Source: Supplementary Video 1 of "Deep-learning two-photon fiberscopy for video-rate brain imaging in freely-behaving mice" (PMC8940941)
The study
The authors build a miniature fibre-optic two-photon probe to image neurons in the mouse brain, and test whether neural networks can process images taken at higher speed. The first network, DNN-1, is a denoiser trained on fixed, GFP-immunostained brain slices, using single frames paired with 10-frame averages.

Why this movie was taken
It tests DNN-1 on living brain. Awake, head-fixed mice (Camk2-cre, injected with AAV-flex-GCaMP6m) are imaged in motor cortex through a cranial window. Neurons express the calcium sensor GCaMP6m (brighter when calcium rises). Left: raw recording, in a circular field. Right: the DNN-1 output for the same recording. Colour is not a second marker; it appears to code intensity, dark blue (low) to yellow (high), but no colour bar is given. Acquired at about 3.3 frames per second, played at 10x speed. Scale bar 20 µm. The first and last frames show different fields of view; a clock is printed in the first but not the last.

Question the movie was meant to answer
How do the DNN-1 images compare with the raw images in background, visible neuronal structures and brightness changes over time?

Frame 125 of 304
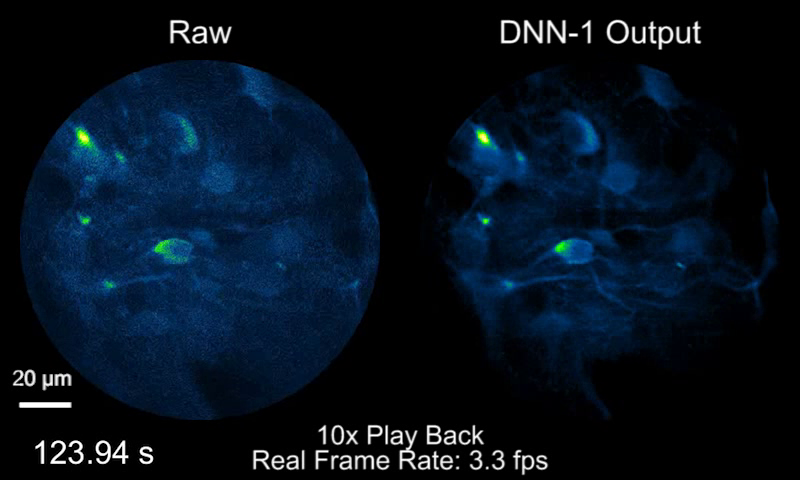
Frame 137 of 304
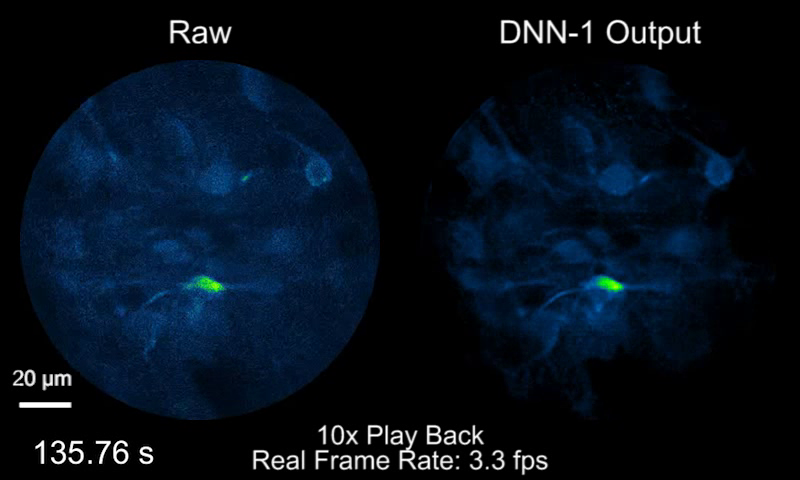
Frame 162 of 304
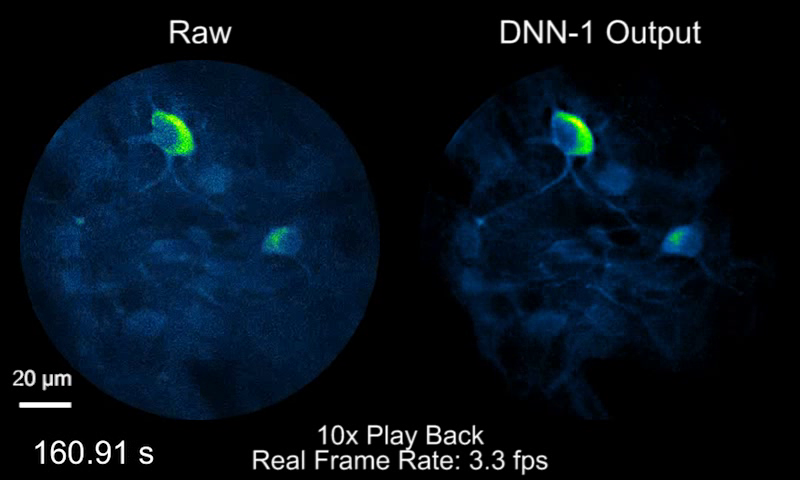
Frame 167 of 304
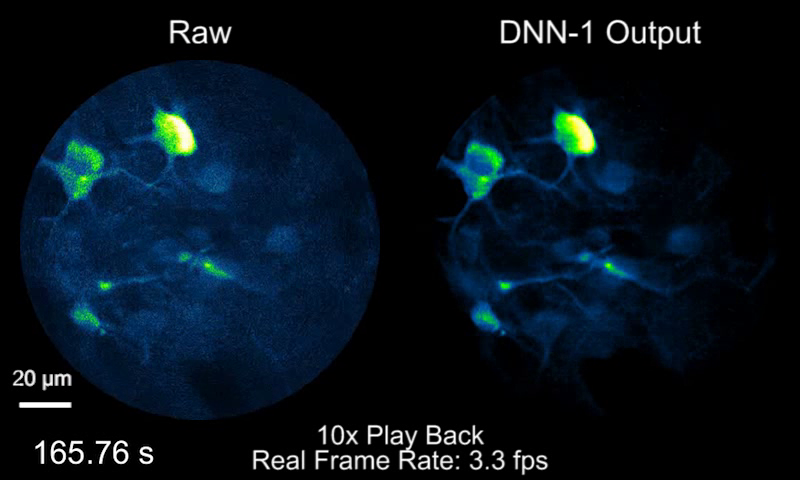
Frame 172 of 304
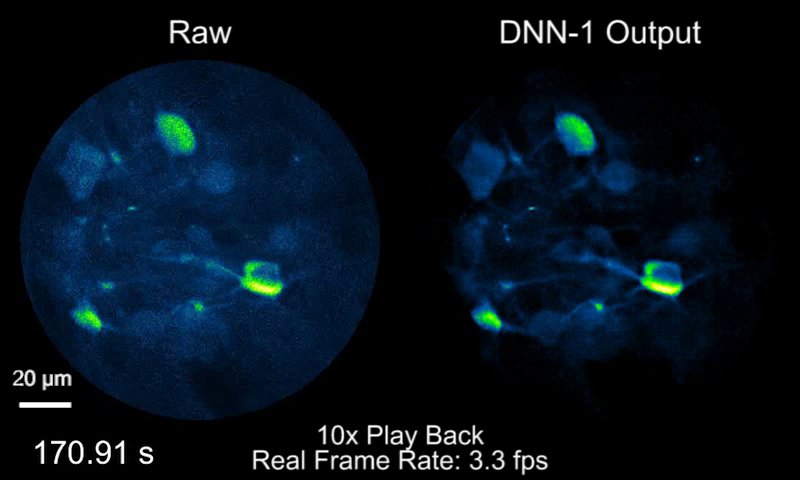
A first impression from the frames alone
A candidate primary dendrite lights before its soma in two events and alone in others. Frames: the curved process meets the small central soma at the same pole when that soma fires (94.85, 102.73, 232.73 s), which suggests it is that cell's dendrite. By the notes it is lit at 100.91-101.82 s with the soma dim before the 102.73 s burst, and it is brightest at 231.82 s before the soma's 232.73 s burst. It is also lit with the soma dim at 163.94, about 189-190, 212.73 and 267.88-268.79 s. Established knowledge: back-propagating spikes should light soma and proximal dendrite within tens of milliseconds, so a lead of about 1 s is not expected from them. Inference: branch-restricted calcium (local spike or plateau) that sometimes recruits the soma. The alternative is a foreign neurite crossing at the pole. The notes left ownership open and did not put these events together.

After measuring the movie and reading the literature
Process lights before soma, probably a passing fibre
A thin process that twice brightens one to two seconds before the cell body it touches is probably another neuron's fibre running past, because in half of its own events it is seen to continue beyond the cell and it stays dark in the cell's largest event.

A small neuron near the centre of this motor cortex field has a curved process at its right pole. The first reader saw it light about a second before the cell body in two events, and alone in others, and proposed a dendrite with local calcium events that sometimes recruit the soma.

What cannot be tested comes first. There is no z-stack and the film samples about once a second, so neither ownership nor the exact lag can be proved.

The sequence itself is seen in the raw panel. The process leads in 2 of 6 soma events (frames 102-104 and 232-234), lights together with the soma in 1 (frame 95), and lights with no soma event in 7 of its own 10 events.

Ownership by this soma is unlikely. In 5 of 10 process events the glow passes the pole and continues to the upper right for about 29 um, beyond what random copies of the path give. In the other five no continuation was detected, so this evidence is partial. The process is also at baseline in 2 of 5 soma events that can be judged, one of them the largest in the film (frames 65-66, 119); frame 12 is spoiled by bright neighbours. In those same two events a different neurite leaving the pole is lit, so the plane contained neurites of the cell. That control is clear in only 3 of 6 soma events overall. In both leads the process is already dimming as the soma brightens.

I put a neighbour's fibre crossing the pole at about 80%. Against complete independence, the lead survives correction over eight time windows (p = 0.02), on six soma events. Shared drive, a contact, or two overlapping fibres could produce it, and so could a true dendrite, at about 12%. None of these causes was tested, nor whether the fibre is axon or dendrite. The statement covers this one process and this one cell; the two other movies show other fields and could not test it.

The paper does not plot or discuss the process. Fig. 2 outlines a small soma that fits but plots neuron 1 only; Figs. 3 and 4 show other data; Supplementary Fig. 7 plots dendrite traces from freely behaving mice without a paired soma. The nearest paper opened, PMC6974354, lists overlapping dendrites of other neurons among sources of false local signals. Nothing here is new beyond a further example: a real sequence, probably with the wrong owner.

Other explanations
(a) The soma's own dendrite with branch-restricted calcium that sometimes recruits the soma: 12%. For: meets the pole; 2 leads; corrected p = 0.02; continuation absent in 5 of 10 process events. Against: dark in 2 of 5 evaluable soma events including the largest; continues past the pole in 5 of 10; already falling as the soma rises in 2 of 2 leads. A continuation could still be the distal part of a dendrite that bends at the pole, which only a z-stack would settle.
(b) Two different structures overlap at the curved segment, one foreign and one owned: about 8%. For: changing appearance, continuation in only half. Against: no event isolates an owned one.
(c) Foreign fibre with shared drive or a contact, within the 80%: perhaps a third of it. For: corrected p = 0.02. Against: 7 of 10 process events have no soma event; n = 6; the oval cell also fires at 232 (z 18.4).
(d) DNN invention: excluded, present in raw.
(e) Lateral motion: up to 12 px over the film but 0-1 px between adjacent lead frames; does not make the lead.
(f) Glow from the oval cell at 232-237 and another cell at 165 adds to those frames; it cannot explain 80, 102 or 151.

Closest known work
PMC6974354 (opened by passages), nearest: soma, trunk and tuft signals of layer 5 cells in awake mice; it mentions regions with overlapping dendrites from other neurons and movement among sources of false local dendritic signals. Same: soma-dendrite comparison with that pitfall. Differs: identified cells, faster imaging, many neurons. Nothing is left as new here beyond one unowned example.
PMC6664352 (opened by passages): review; soma firing correlates with calcium in proximal trunk and basal dendrites, and putative branch-specific signals may be misread.
PMC8815790 (not opened; search abstract): adjacent sources contaminate cell traces with false transients.

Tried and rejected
Own right-hand neurite as a 6 of 6 positive control: narrowed to 3 of 6 after a rotation test. Lead as pure coincidence: weakened, corrected p = 0.02 over eight windows; single windows run from 0.007 (0-2 frames) to 0.44 (-1 to 1), and the 1-2 frame lead gives 0.08. Continuation in every process event: rejected, 5 of 10. The lower-right process also leads at frame 94 (z 5.7, soma 0.9) but is dark at 66, 104, 119, 234. First registration attempt failed on a library argument, redone. Traces are display intensity (R+G of a colour map, compressed video), so amplitudes are ordinal.

